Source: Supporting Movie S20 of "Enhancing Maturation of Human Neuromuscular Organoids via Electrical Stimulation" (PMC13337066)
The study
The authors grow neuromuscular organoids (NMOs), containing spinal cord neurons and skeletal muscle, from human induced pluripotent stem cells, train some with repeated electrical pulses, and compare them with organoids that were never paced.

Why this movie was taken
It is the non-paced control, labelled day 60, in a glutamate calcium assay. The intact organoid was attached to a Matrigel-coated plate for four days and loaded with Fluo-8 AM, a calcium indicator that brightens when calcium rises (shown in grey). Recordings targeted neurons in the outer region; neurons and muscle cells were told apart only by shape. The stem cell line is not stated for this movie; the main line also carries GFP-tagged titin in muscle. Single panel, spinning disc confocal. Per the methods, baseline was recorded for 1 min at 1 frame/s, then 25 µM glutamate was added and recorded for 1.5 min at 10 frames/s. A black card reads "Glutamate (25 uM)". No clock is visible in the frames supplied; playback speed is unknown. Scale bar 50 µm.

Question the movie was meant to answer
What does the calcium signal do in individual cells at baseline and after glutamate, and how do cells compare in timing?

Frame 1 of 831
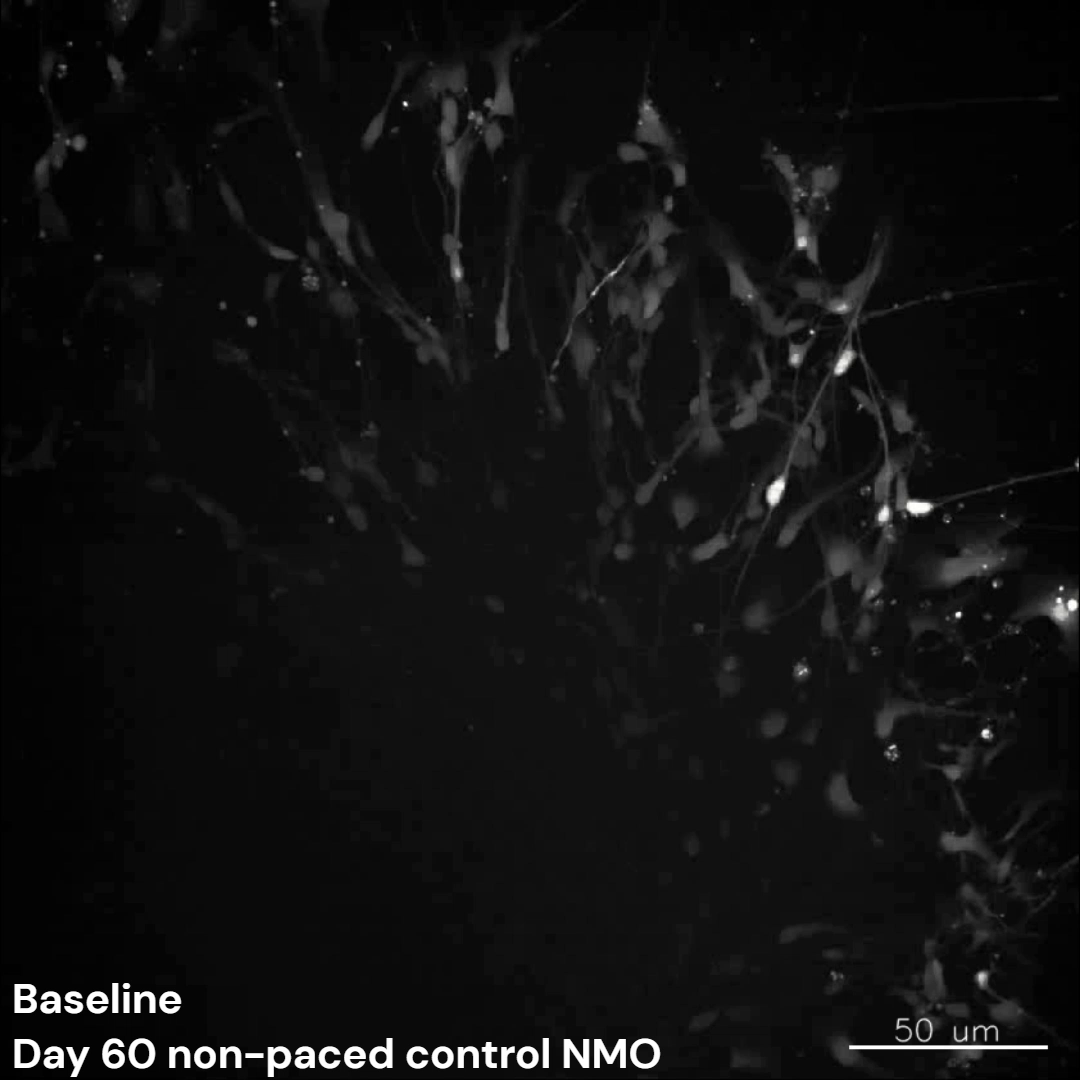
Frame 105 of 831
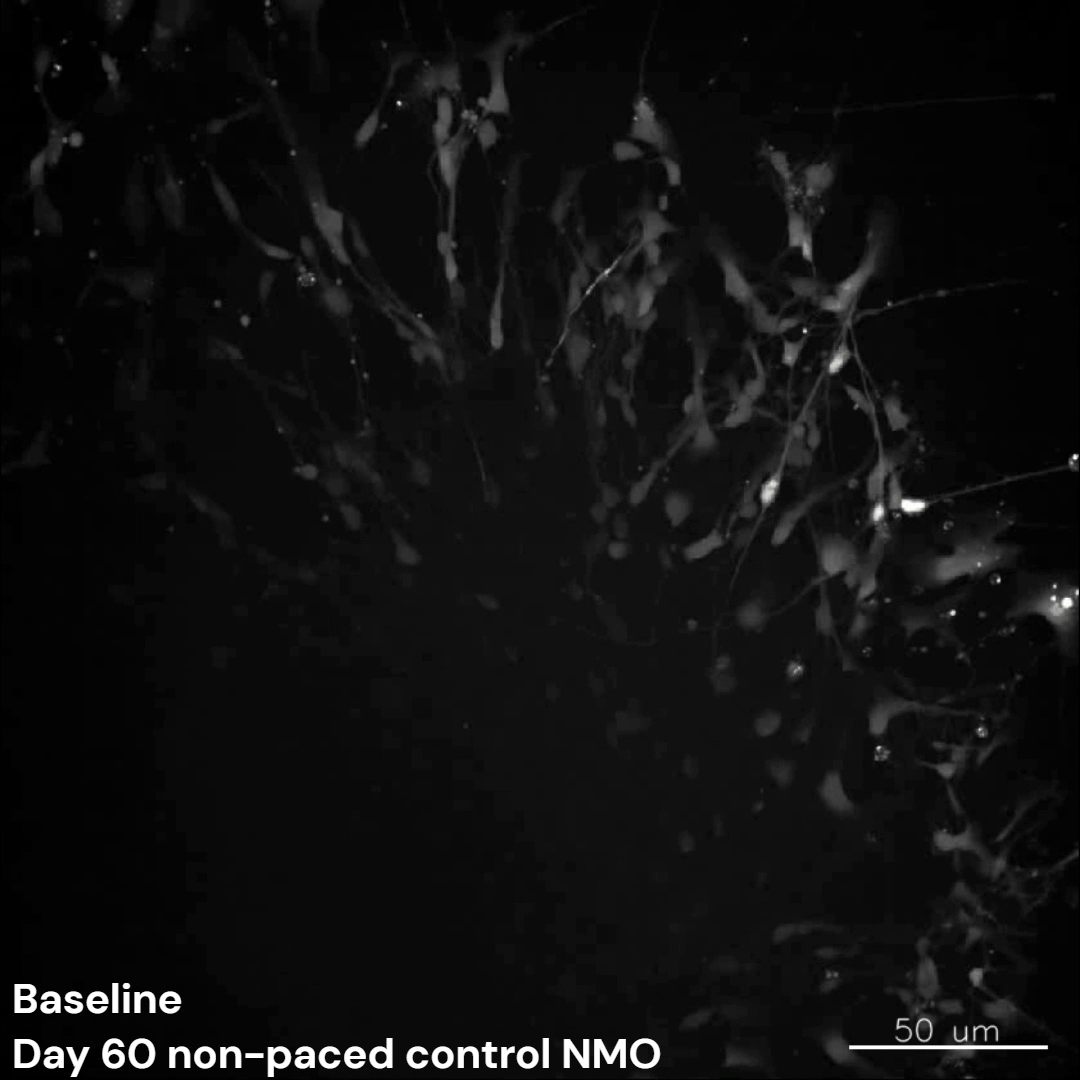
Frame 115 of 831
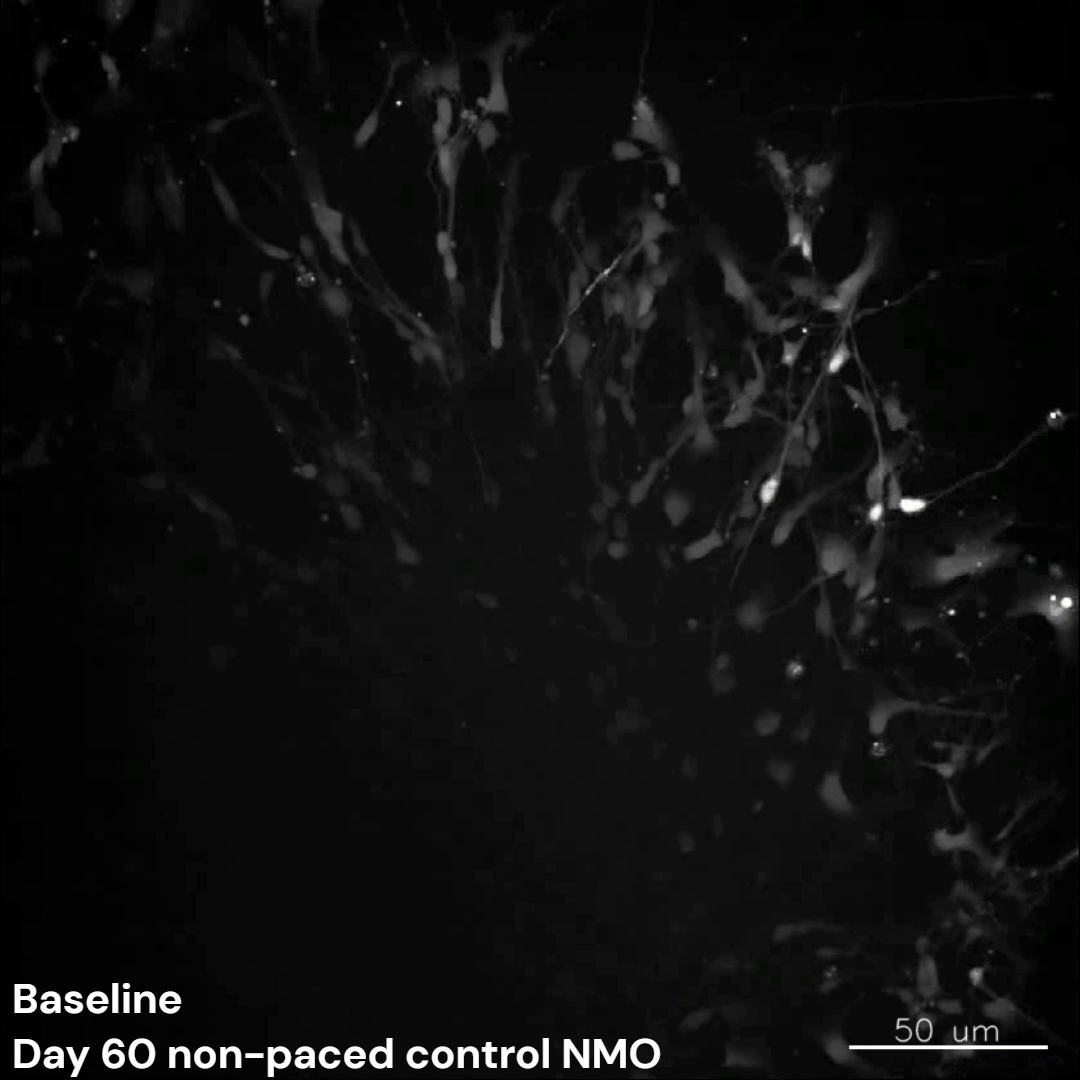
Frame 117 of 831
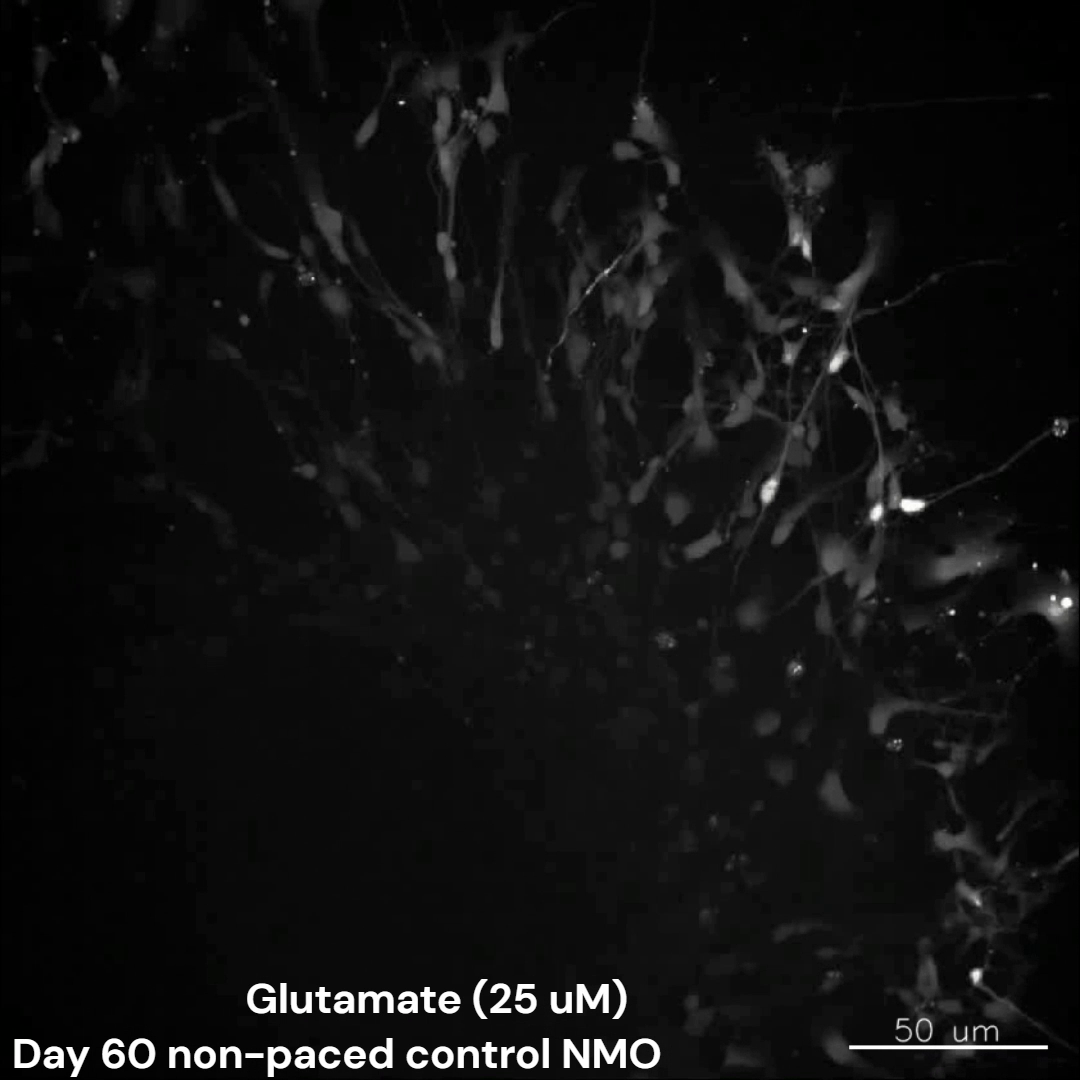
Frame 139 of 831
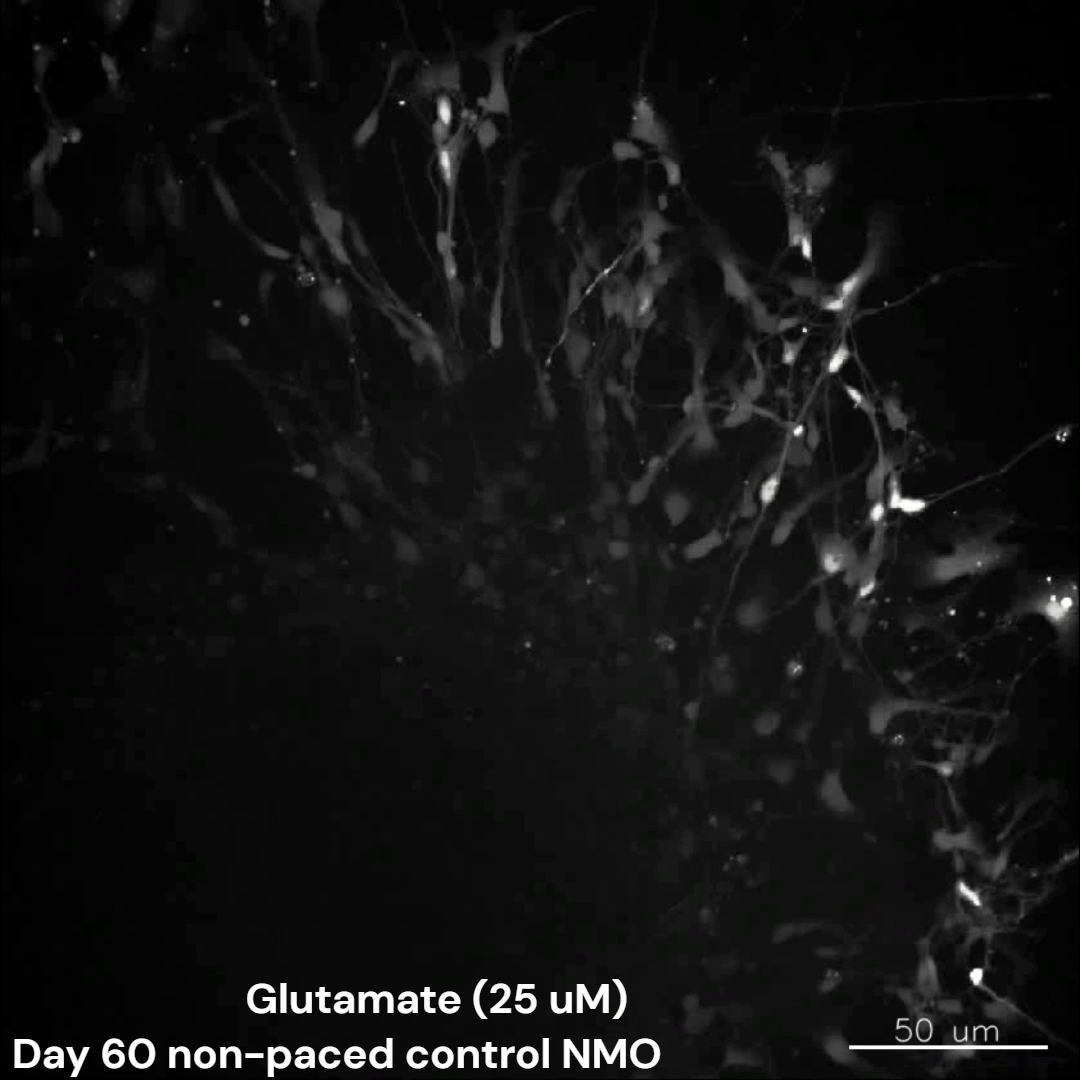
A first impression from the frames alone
One cell keeps its own slow calcium rhythm before and after glutamate, with a long pause and a slow ramp before late events. Seen: this soma fires near frames 7, 19, 35 and 53, responds strongly to glutamate, then is quiet until isolated events near 553 and 699 that no touching soma follows. The baseline gaps lengthen (about 12, 16 and 18 frames), and the late gap is about 146 frames. If baseline is 1 frame/s and the later part 10 frames/s, all gaps fall near 12 to 18 s, so one clock could run in both periods. If the 116 baseline frames are a doubled 1 min recording, the baseline gaps are only about 6 to 9 s and the match fails. The 553 and 699 events start with a slow foot, and the roughly 6% rise at 825 could be another one, about 12.6 s after the 699 peak at 10 frames/s. Established: pacemaker currents and store refilling can both produce a slow ramp before a fast rise. Inference: an intrinsic oscillator that the glutamate response silenced or reset for about 30 s.

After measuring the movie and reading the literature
One organoid cell keeps its own slow beat
In a lab-grown human nerve-muscle organoid, one cell flashes with calcium every so often while its neighbours do not, fades before any drug is added, answers glutamate, stays quiet, and then flashes twice more, but whether one steady clock sets the timing is not shown.

First, what is missing: no blockers, vehicle control, raw times or longer recording exist here, and the paper's trace figure S14c could not be opened. The cause is untested.

The events themselves are real. One soma of 213 regions in the unpaced organoid brightens at frames 7, 19, 35 and 53 by 67 to 144%, responds to glutamate, goes flat, and brightens again at 553 and about 698. Difference images show the same soma each time. No other region shares the baseline events (best r 0.21), and late correlations with other regions, up to 0.67 after a lag search, have scattered lags and small signals.

The tissue drifts about ten times less per file frame after glutamate, which agrees with 1 and 10 frames/s. On that ratio the late gap of 146 frames equals the baseline gaps of 12 to 18. But this is weak evidence for one clock: two random late peaks would fall that close with probability about 0.19, and there is only one late gap.

Two details change the story. Large events stop at frame 53, about 60 file frames before glutamate, leaving rises of only 6 to 9% near 71, 87 and 99, the last marginal. So glutamate did not silence a vigorous oscillator. A slow foot also precedes baseline events, as far as coarse sampling shows. A 12% soma-shaped rise closes the movie before any peak.

Across three movies, 12 cells have at least three baseline events. Five of them show two or more late events, against 4 of 328 cells with none at baseline. That supports persistence of activity in some cells. Seven of 12 do not resume. Ten of 11 late gaps lie inside ten times the cell's own baseline range, but late gaps often fit other cells' ranges as well, and mean gaps do not correlate across the five cells (rho 0.3, p 0.62). The long pause is not general; an S21 cell has none.

The safest account is that a minority of cells, active at baseline, produce slow private calcium events again after glutamate. A conserved clock and irregular refractory transients are about equally likely, and intrinsic origin is inference. Cell type is by shape only.

In the passages read, the paper reports synchronous events and only peak and kinetics. The nearest opened paper shows slow single-cell calcium oscillations in mouse striatum that resist synaptic blockers. What remains new is their presence before and after glutamate in human neuromuscular organoids. It is a new case of a known kind, and a caution that a baseline average used as F0 includes such events.

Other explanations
1. Irregular spontaneous transients with a refractory period and no clock: about 0.45, equal to the favoured reading. For: variable gaps, chance probability 0.19, no cell-specific gap match. Against: baseline gaps, small beats included, stay near 12-18 frames.
2. Unseen synaptic or glial input (can combine with either reading): about 0.35. For: no pharmacology; lagged r up to 0.67 with distant ROIs. Against: those ROIs have residual SD of 0.013-0.036, lags from -38 to +58 frames and no common lag, as a best-of-61-lags search in 189 ROIs would give by chance.
3. Glia or precursor rather than neuron: not excluded; no marker, shape only.
4. Drift, focus or codec artefact: under 0.03 for the large events; about 0.2 for the smallest baseline beats.
5. Pause caused by glutamate: possible, untested. Against: large events had already stopped; one S21 cell does not pause. For: even small beats are absent from 230 to 450.
6. Only the baseline doubled, so intervals do not match: unlikely, since drift gives a ratio of about 10 per file frame; but this assumes drift speed was constant across the addition.

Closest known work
Nearest: PMC3893197 (opened passages): slow spontaneous calcium oscillations in single striatal neurons and astrocytes, resistant to TTX and CNQX/AP5, dependent on mGluR5 and IP3 stores. Same: slow single-cell transients. Differs: mouse striatum, median event 18 s, partly multicellular, mechanism tested. Left as new: private slow events before and again after a glutamate addition, in human neuromuscular organoids.
PMC7198714 (opened passages): rat spinal cultures, asynchronous intrinsic firing at about 30% of electrodes after CNQX, needing persistent sodium and TRPM4 currents; electrodes, no calcium or glutamate challenge.
PMC6739638 (opened passages): human cerebral organoids with individual, little synchronised calcium activity at days 76-104; no single-cell rhythm across a glutamate addition in the passages read.
PMC10730704 (opened passages): human neuromuscular cultures, Fluo-8, neuronal transients persisting in curare; no rhythm analysis in the passages read.
PMC13495673 (opened passages): human spinal organoid patch clamp; no slow calcium rhythm in the passages read.
PMC9072315 (opened, one short passage): iPSC motor neuron excitability, not informative here.
PMC6927941 (not opened, abstract only): store-operated channels in slow striatal oscillations.

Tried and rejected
Late network followers: none at comparable size; a lagged search gives r up to 0.67 but scattered lags. Baseline followers: best r 0.21. Cell-specific gap match across 5 cells: failed, rho 0.3, p 0.62. Chance of the gap match: 0.19, so it is weak. Small baseline beats and final rise against other ROIs: mostly survive. Doubled frames: cannot be tested. Step-like edge traces in S20 were set aside after inspection. One script returned nothing, rerun as a check. Figure S14 could not be opened.

